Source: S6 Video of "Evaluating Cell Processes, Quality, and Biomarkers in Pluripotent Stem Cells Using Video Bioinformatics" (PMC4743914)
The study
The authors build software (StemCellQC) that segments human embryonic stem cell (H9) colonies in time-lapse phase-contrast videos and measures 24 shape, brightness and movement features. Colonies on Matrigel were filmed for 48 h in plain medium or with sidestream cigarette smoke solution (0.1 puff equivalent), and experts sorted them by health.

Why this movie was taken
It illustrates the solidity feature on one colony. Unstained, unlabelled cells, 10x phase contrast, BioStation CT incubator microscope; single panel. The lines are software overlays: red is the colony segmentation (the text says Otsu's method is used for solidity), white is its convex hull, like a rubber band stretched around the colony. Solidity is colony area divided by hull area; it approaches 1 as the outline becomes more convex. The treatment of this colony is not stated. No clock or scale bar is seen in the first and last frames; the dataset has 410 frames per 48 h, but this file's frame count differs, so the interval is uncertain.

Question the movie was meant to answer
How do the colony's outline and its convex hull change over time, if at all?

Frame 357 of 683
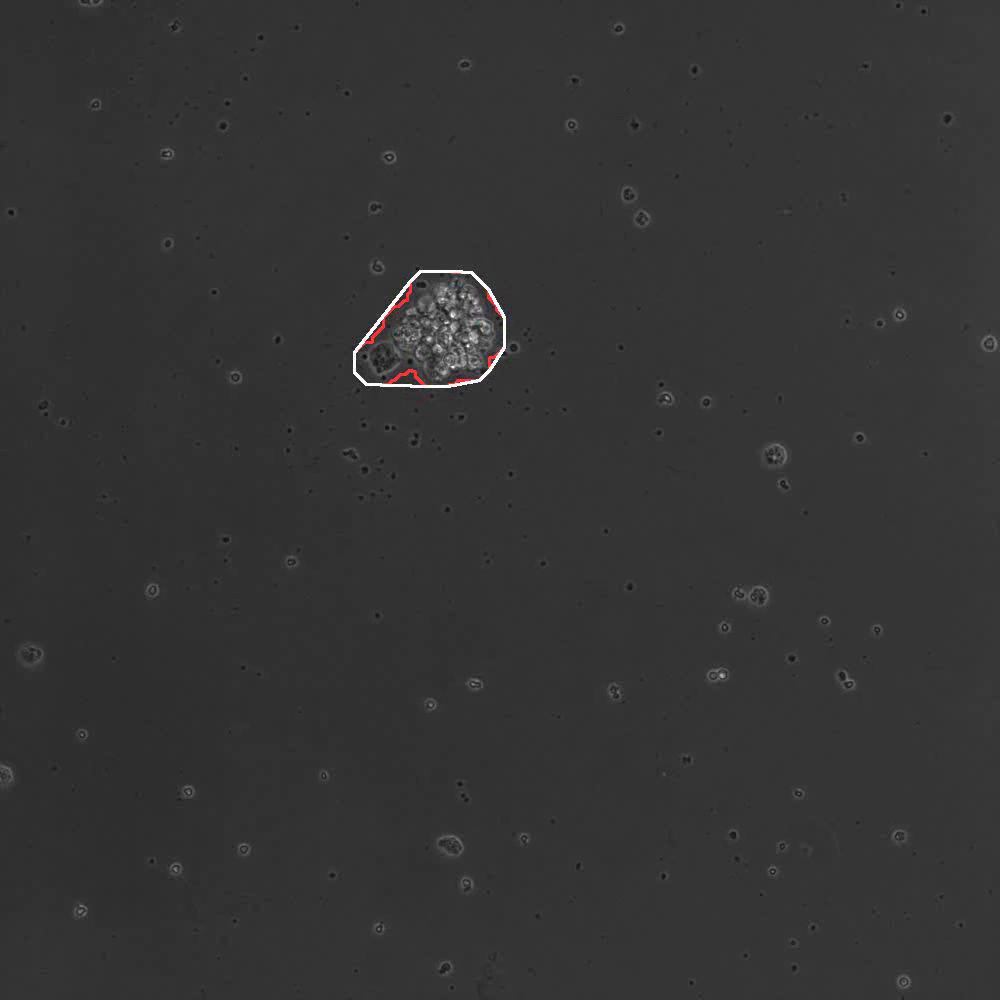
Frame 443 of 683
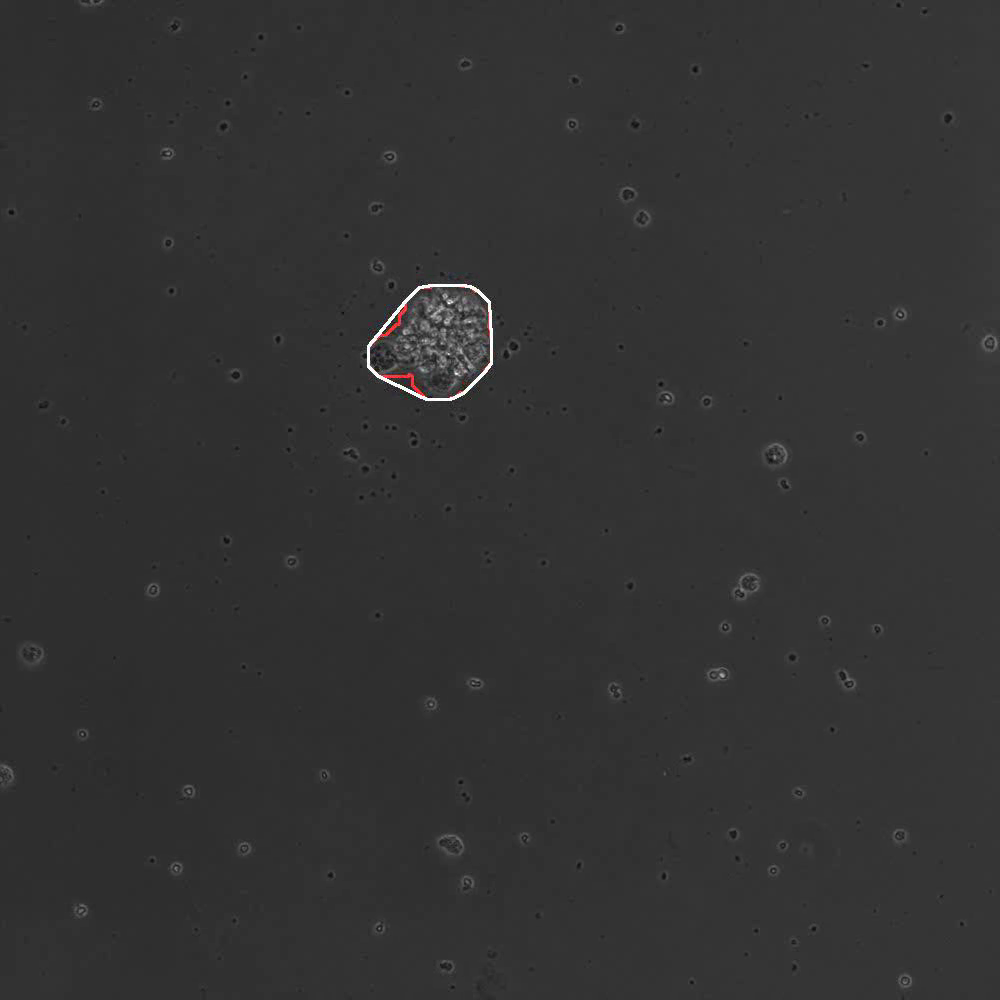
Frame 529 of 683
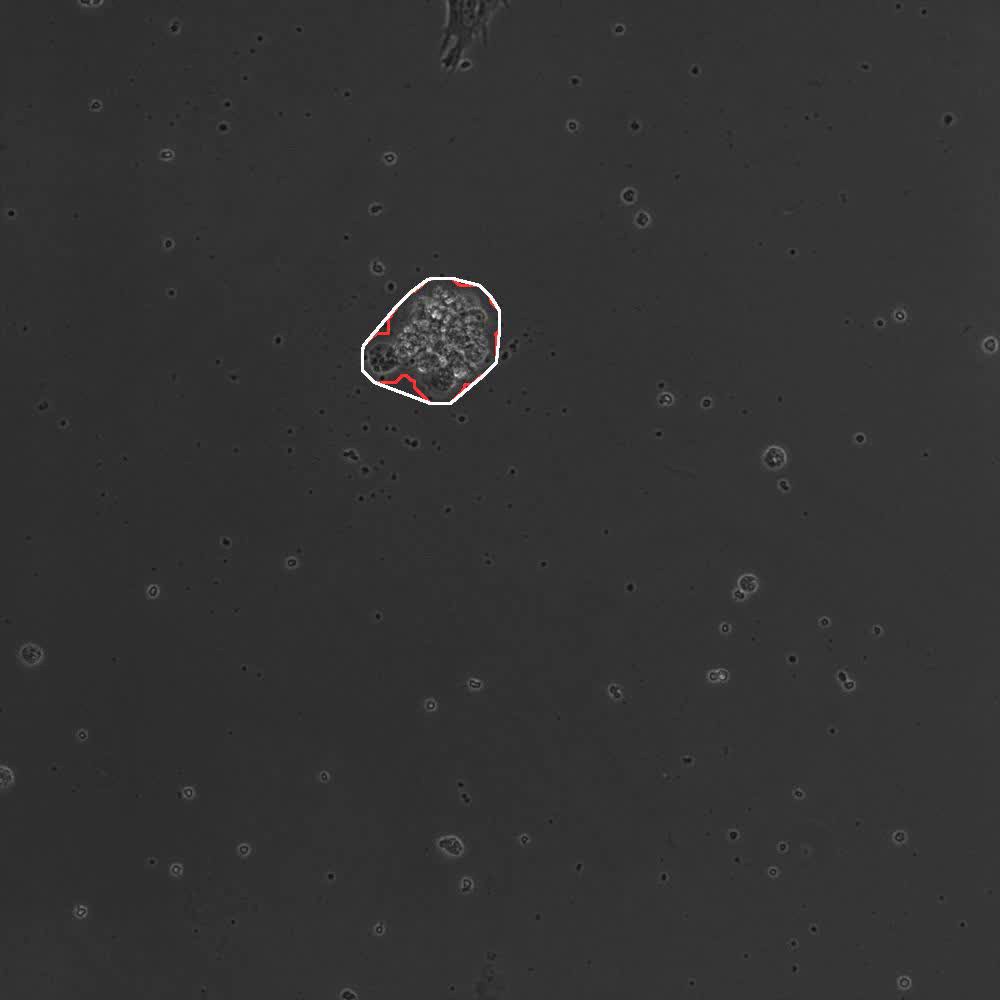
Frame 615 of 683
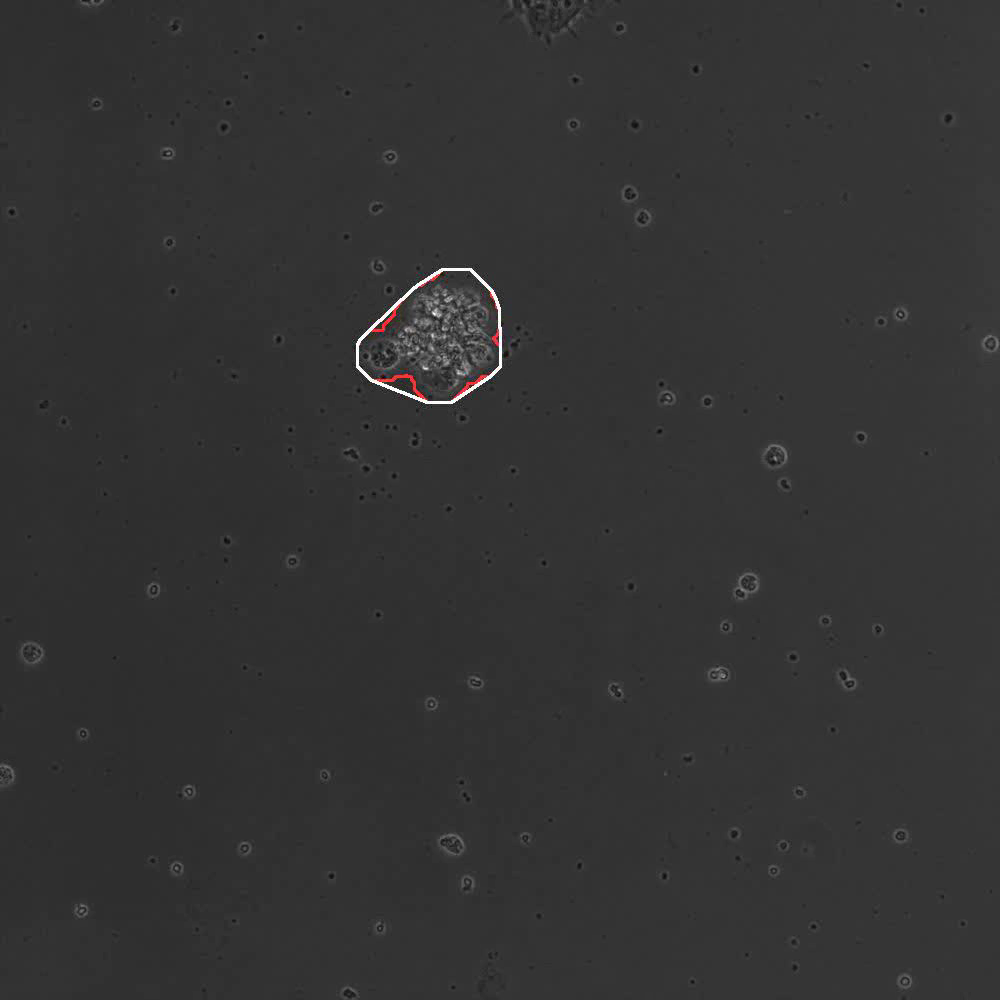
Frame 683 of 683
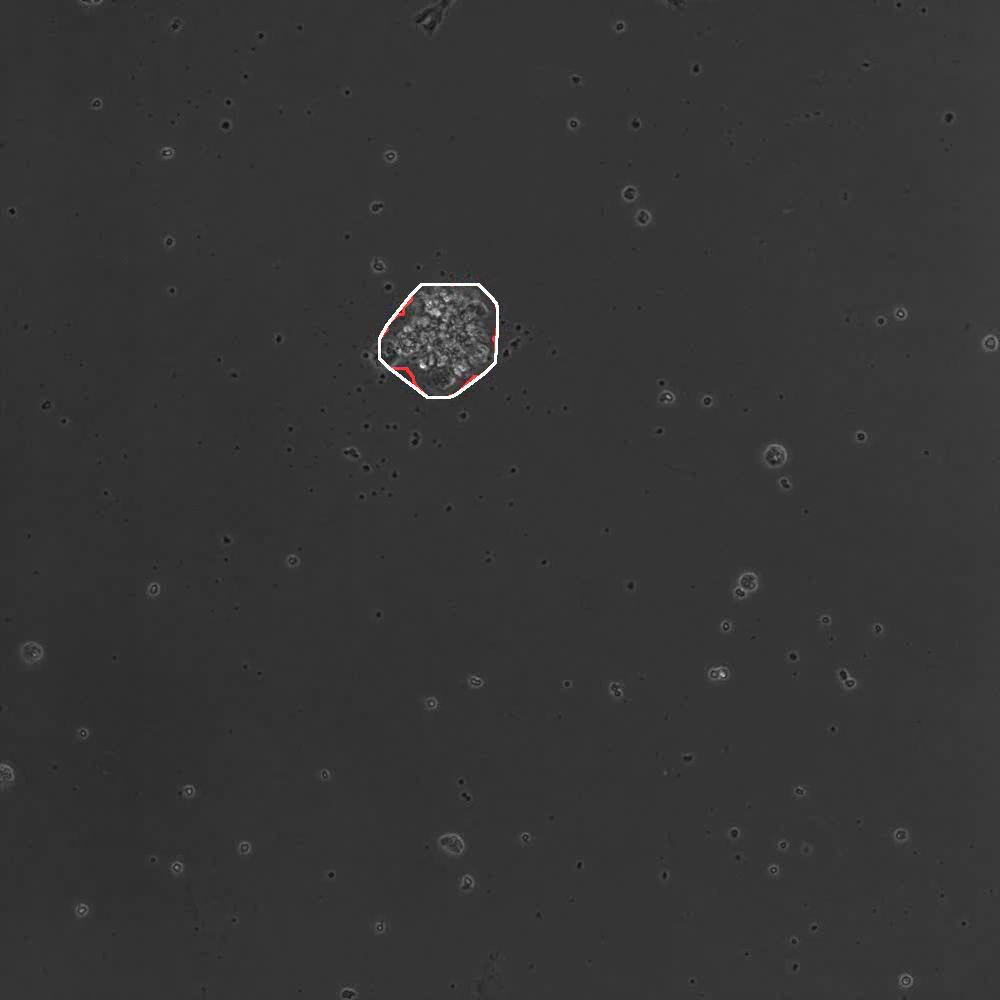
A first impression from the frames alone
The whole colony stops within a short window while a neighbour in the same field stays active. Seen: up to about 385 the interior rearranges within a few frames. From about 405 to 683 the same bright bodies keep the same neighbours, and no lamella or crawling is visible. Another group of cells protrudes and withdraws from about 490, so neither a paused recording nor a culture-wide failure explains the stillness. Inference: a near-synchronous stop across many cells suggests shared failure, such as a death signal passed between coupled cells, a common energy crisis, or late stress toxicity. The mass stays intact and stuck down instead of fragmenting, which is less expected for complete apoptosis with disintegration. A living but arrested, over-contracted mass is not excluded.

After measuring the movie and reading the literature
Dying stem cell colony slows, then abruptly stops
One small stem-cell colony that the authors call dying gradually loses its internal movement, rocks for a while largely as one mass, and then becomes still across its whole interior within a few recorded frames, while other cells that enter the field later are active.

What cannot be tested comes first: no viability or caspase signal exists for this colony, and only one dying colony was filmed. Everything below is one event in one colony.

The colony does stop, and it does not restart. Up to about frame 350 its interior is so restless that one distinct frame barely predicts the next (correlation -0.01 to 0.36); from 401 to the end it is 0.96-0.98. Slow creep of 0-3 px and gradual texture change remain, and the mass shrinks a little late on. This is not a frozen recording: kept frames are not duplicated and background and debris run smoothly through the stop. A cell group entering at the top edge from about 497 makes the same kind of measure fall to 0.18-0.42. It was out of view when the colony stopped, so it shows only that cells in the culture were alive later. None of three other colonies, two healthy and one unhealthy, becomes still.

The stop looks synchronous: most interior pixels cross the threshold at 389, with no visible wave. Much of that step is the end of whole-mass rocking. In 369-387, 0.77-0.97 of patches already share one rigid motion, against under half in sampled frames up to 333. With rigid motion removed, consecutive-frame stillness arrives at different times in different places, 331 to 373. But the same test at three frames' lag speaks partly against this: residual internal change persists to 385 and the share of still pixels then jumps from 0.54 to 0.99 at 389. So there is a gradual loss of internal activity followed by a genuine final step. Mechanical coupling, with rocking also bending the mass, is my preferred reason; a rapid shared shutdown of the remaining cells is not excluded.

The simplest meaning is colony death, and the authors say so. The movie is captioned as a representative dying colony, and what looks like the same colony appears at its 'time of death'. They place death of the six dying colonies at about 30 h, with centroid motion falling near zero at 26 h, sub-diffusive motion and flat area afterwards. Frame 389 falls at roughly 25-29 h on their axis (inference). They assign apoptosis, but the caspase panels show healthy and unhealthy colonies only, so the kind of death here is untested.

What I did not find there is the order of events inside the colony. That is a detail of a reported event. Collective death has precedents such as ferroptotic waves, but nothing here points to that mechanism.

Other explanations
1. True near-synchronous shutdown by a signal passed between cells or a shared energy crisis (0.2 as cause of the sharp step). For: most pixels stop at 389, and a rigid-corrected step remains at three-frame lag. Against: rearrangement wanes and rigidity rises over tens of frames beforehand; an outlying cell stops earlier. A wave crossing within one or two frames could not be resolved.
2. Living but arrested, over-contracted colony (0.1). For: no dye, mass intact, slow late shrinkage. Against: no recovery over about 140 distinct frames; authors class it as dying.
3. Firm re-attachment or trapping while cells live on (0.05). Against: three of three live colonies never exceed 0.71.
4. Recording, compression or focus artefact (<0.03). Against: steady debris and background, no duplicate frames, later motion at the edge.
5. Culture-wide failure (<0.05): the edge group is active from about 497, though not in view at 389.

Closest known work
Nearest: PMC4743914 (source, opened): dying hESC colonies, n = 6, stop moving and die at about 30 h. Left as new: only the order of events inside one colony (waning rearrangement, rocking as one mass, stop), n = 1.
PMC8084167 (opened, passages): hESC phase-contrast classes including apoptotically blebbing cells; a large attached cell undergoing apoptosis looks like a cluster of them. Differs: classification, no stop.
PMC11639682 (opened, passages): ferroptotic trigger waves through human cells at about 5.5 um/min. Differs: here no wave is resolved and the death type is unknown.
PMC9047449 (abstract only): label-free phase imaging of apoptosis and necrosis in single cells.
PMC4496347 (abstract only): gap-junction bystander apoptosis in cancer cells.
PMC4110749 (abstract only): hESC time-lapse with frequent death of daughter cells.

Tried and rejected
Claiming the synchrony is only rocking: rejected, because at three-frame lag a step survives removal of rigid motion. Fixed-patch correlation: 4 of 8 patches were contaminated by the jittering overlay, so masked local correlation replaced it. First scan of other movies gave no output, rerun on pairs. Travelling wave: not seen in the stop-time map. Field-wide step at 389: not found. Rigid fits before about 321 sometimes reach the search limit, so early values are rough. First run of the main script ran out of memory.

